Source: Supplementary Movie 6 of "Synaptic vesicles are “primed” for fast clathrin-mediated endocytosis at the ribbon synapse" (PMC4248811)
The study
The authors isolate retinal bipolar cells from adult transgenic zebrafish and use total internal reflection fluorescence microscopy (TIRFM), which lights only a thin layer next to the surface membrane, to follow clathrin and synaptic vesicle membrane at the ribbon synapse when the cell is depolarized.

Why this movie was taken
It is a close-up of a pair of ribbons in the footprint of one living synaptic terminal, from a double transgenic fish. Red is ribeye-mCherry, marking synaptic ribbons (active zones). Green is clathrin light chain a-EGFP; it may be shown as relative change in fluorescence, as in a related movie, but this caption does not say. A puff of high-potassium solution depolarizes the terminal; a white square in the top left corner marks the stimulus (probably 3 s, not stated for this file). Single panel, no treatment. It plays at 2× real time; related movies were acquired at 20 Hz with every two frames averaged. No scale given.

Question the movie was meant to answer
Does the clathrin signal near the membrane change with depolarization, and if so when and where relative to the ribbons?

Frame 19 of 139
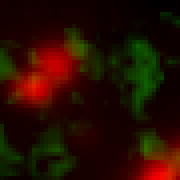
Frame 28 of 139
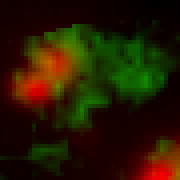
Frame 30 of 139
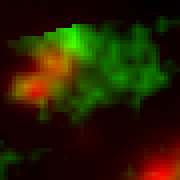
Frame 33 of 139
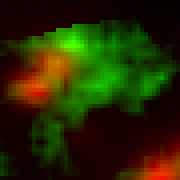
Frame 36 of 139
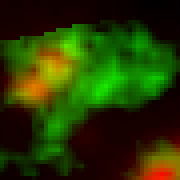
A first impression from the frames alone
Clathrin gain starts within a few frames of depolarization, perhaps too fast for coat assembly from scratch. Clathrin light chain-EGFP thickens at the upper ribbon and flank by frame 28, and by frame 30 it is a hotspot clearly above resting flicker. The mark appears at frame 25. If frames are about 0.1 s apart, the lag is only a few tenths of a second, while coated pits in other cells last about a minute on average. My guess is that some clathrin was already bound to vesicles or stored at the active zone and entered the illuminated layer or membrane with release, so retrieval machinery would not have to be recruited from zero. Rapid capture of free triskelia by adaptors is the main alternative. Frame timing is uncertain, and edge pixels exaggerate relative change.

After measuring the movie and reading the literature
Clathrin gathers near ribbons about a second after depolarization
In the one cell filmed, the coat protein clathrin built up beside one pair of synaptic ribbons and clearly exceeded its resting flicker about one second after a half-second depolarizing puff; the source paper already reports fast clathrin build-up as its main finding.

A bipolar cell terminal was depolarized by a brief potassium puff while clathrin near its surface was imaged. The first reader saw clathrin thicken at the upper ribbon and flank within a few frames, and guessed that it was already on vesicles or stored at the active zone.

What could not be tested comes first. All clathrin movies show one cell and one stimulus, and there is no zero-calcium, cytosolic-protein or adaptor-block recording, so the cause is untested here. The very early onset was tested and did not pass: in none of seven regions did the first 0.8 s of rise exceed the largest resting rise of equal length.

A sustained rise is nevertheless real. The flank exceeds resting mean plus three standard deviations at frame 29 and reaches half its peak at frame 30; the upper ribbon follows at 30 and neighbouring membrane at 31-32. In the whole-footprint Movie 1, five of seven regions and one of two ribbon clusters show a sustained rise. Ribbon and flank red change by 1% or less and the footprint mean does not rise. Red does increase in some dim regions away from the ribbons, which I cannot explain, and spontaneous later rises can be as steep.

The lag needed correcting. Movie 1 is the same recording at twice the sampling, and pair-averaging it reproduces this movie. One frame is about 0.2 s and the marked puff about 0.5 s; Figure 6B fits the same clock by eye. The clear rise thus comes at about 0.8-1.0 s, with a few tenths of a second of uncertainty because Movie 1 looks temporally smoothed. That is still far faster than a coated pit.

The paper's own evidence bears on cause: clathrin moves as slowly as vesicle protein and partly with it, and averages of 6 and 12 cells rise in a fraction of a second. Yet sites chosen by fusion gain no net clathrin, and clathrin gathers farther from the ribbon than fusion does. This leans towards clathrin-bearing membrane arriving or spreading beside the release site. Rapid capture of local clathrin, or movement of clathrin-bearing structures within the illuminated layer, remain possible.

None of this is new. The title, abstract, Figures 3, 6 and 7 and the Discussion report the fast onset, contrast it with classical coated pits and propose pre-bound clathrin. Two details deserve a reader's notice: the movie caption says 'delayed' while the abstract says within 100 ms, and Figure 3B describes this footprint as stimulated for 3 s although the mark and Figure 6 indicate 0.5 s.

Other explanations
1. Rapid capture of local or free triskelia by adaptors, ~25%. For: the rise matures over 1-3 s and outlasts the puff; the free fraction (D = 4 um2/s) could cross 1 um in well under a second (inference). Against: the free fraction is reported as a few percent. Pitstop2 left rise time unchanged but nearly halved event number (Fig 5D-E), which is ambiguous.
2. Clathrin-bearing structures move axially or laterally in the evanescent field without fusion, ~20%. For: resting patches drift and flicker; loss elsewhere accompanies gain; red also rises in some dim regions; the paper says TIRF cannot separate dissociation from movement for the losses. Against: synaptophysin-EGFP under the membrane did not change (2 terminals).
3. Focus, bleed-through, marker or display artefact, ~3%. Against: ribbon and flank red steady; local response, present in movie 1 fluorescence. Edge pixels and the 0.6 ceiling do exaggerate the hotspot.
4. Chance flicker, ~2% for the sustained rise; not excluded for the first ~0.8 s alone.

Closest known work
PMC4248811 (source, opened): nearest known; same observation, same contrast with slow coated pits, same explanation. Nothing of the reader's claim is left as new.
PMC3934443 (opened at passages): fixed mouse retina; clathrin-mediated endocytosis seemed dominant in ON bipolar terminals; no live kinetics.
PMC5807904 (opened at passages): review of clathrin in vesicle recycling; the passages returned held no live clathrin onset at ribbons.
PMC4598626 (abstract only): newly fused vesicle proteins spread within seconds, then recluster periactively in hippocampal neurons; clathrin arrival not described in the abstract.
PMC7565815 (abstract only): stimulation redistributes clathrin and coated vesicles in axons, by EM; no sub-second live timing in the abstract.

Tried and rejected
The 0.1 s/frame assumption, and a ~1 s interval implied by a 3 s puff: both rejected by matching to movie 1 and Fig 6B. Focus or drift at the ribbons: rejected (ribbon red steady). My movie 1 regions in a check had row and column mis-set by about 5 px and are discarded; a check replaces them. The offset correlation in a check returned nan and was redone in a check. An onset earlier than ~0.8 s: tested against resting excursions and not supported in 7 of 7 regions. sypHy Movie 5: green over the ribbon brightens at frames 12-13 after a mark at 10-12, but another region was bright before the mark; viewed only, not measured.

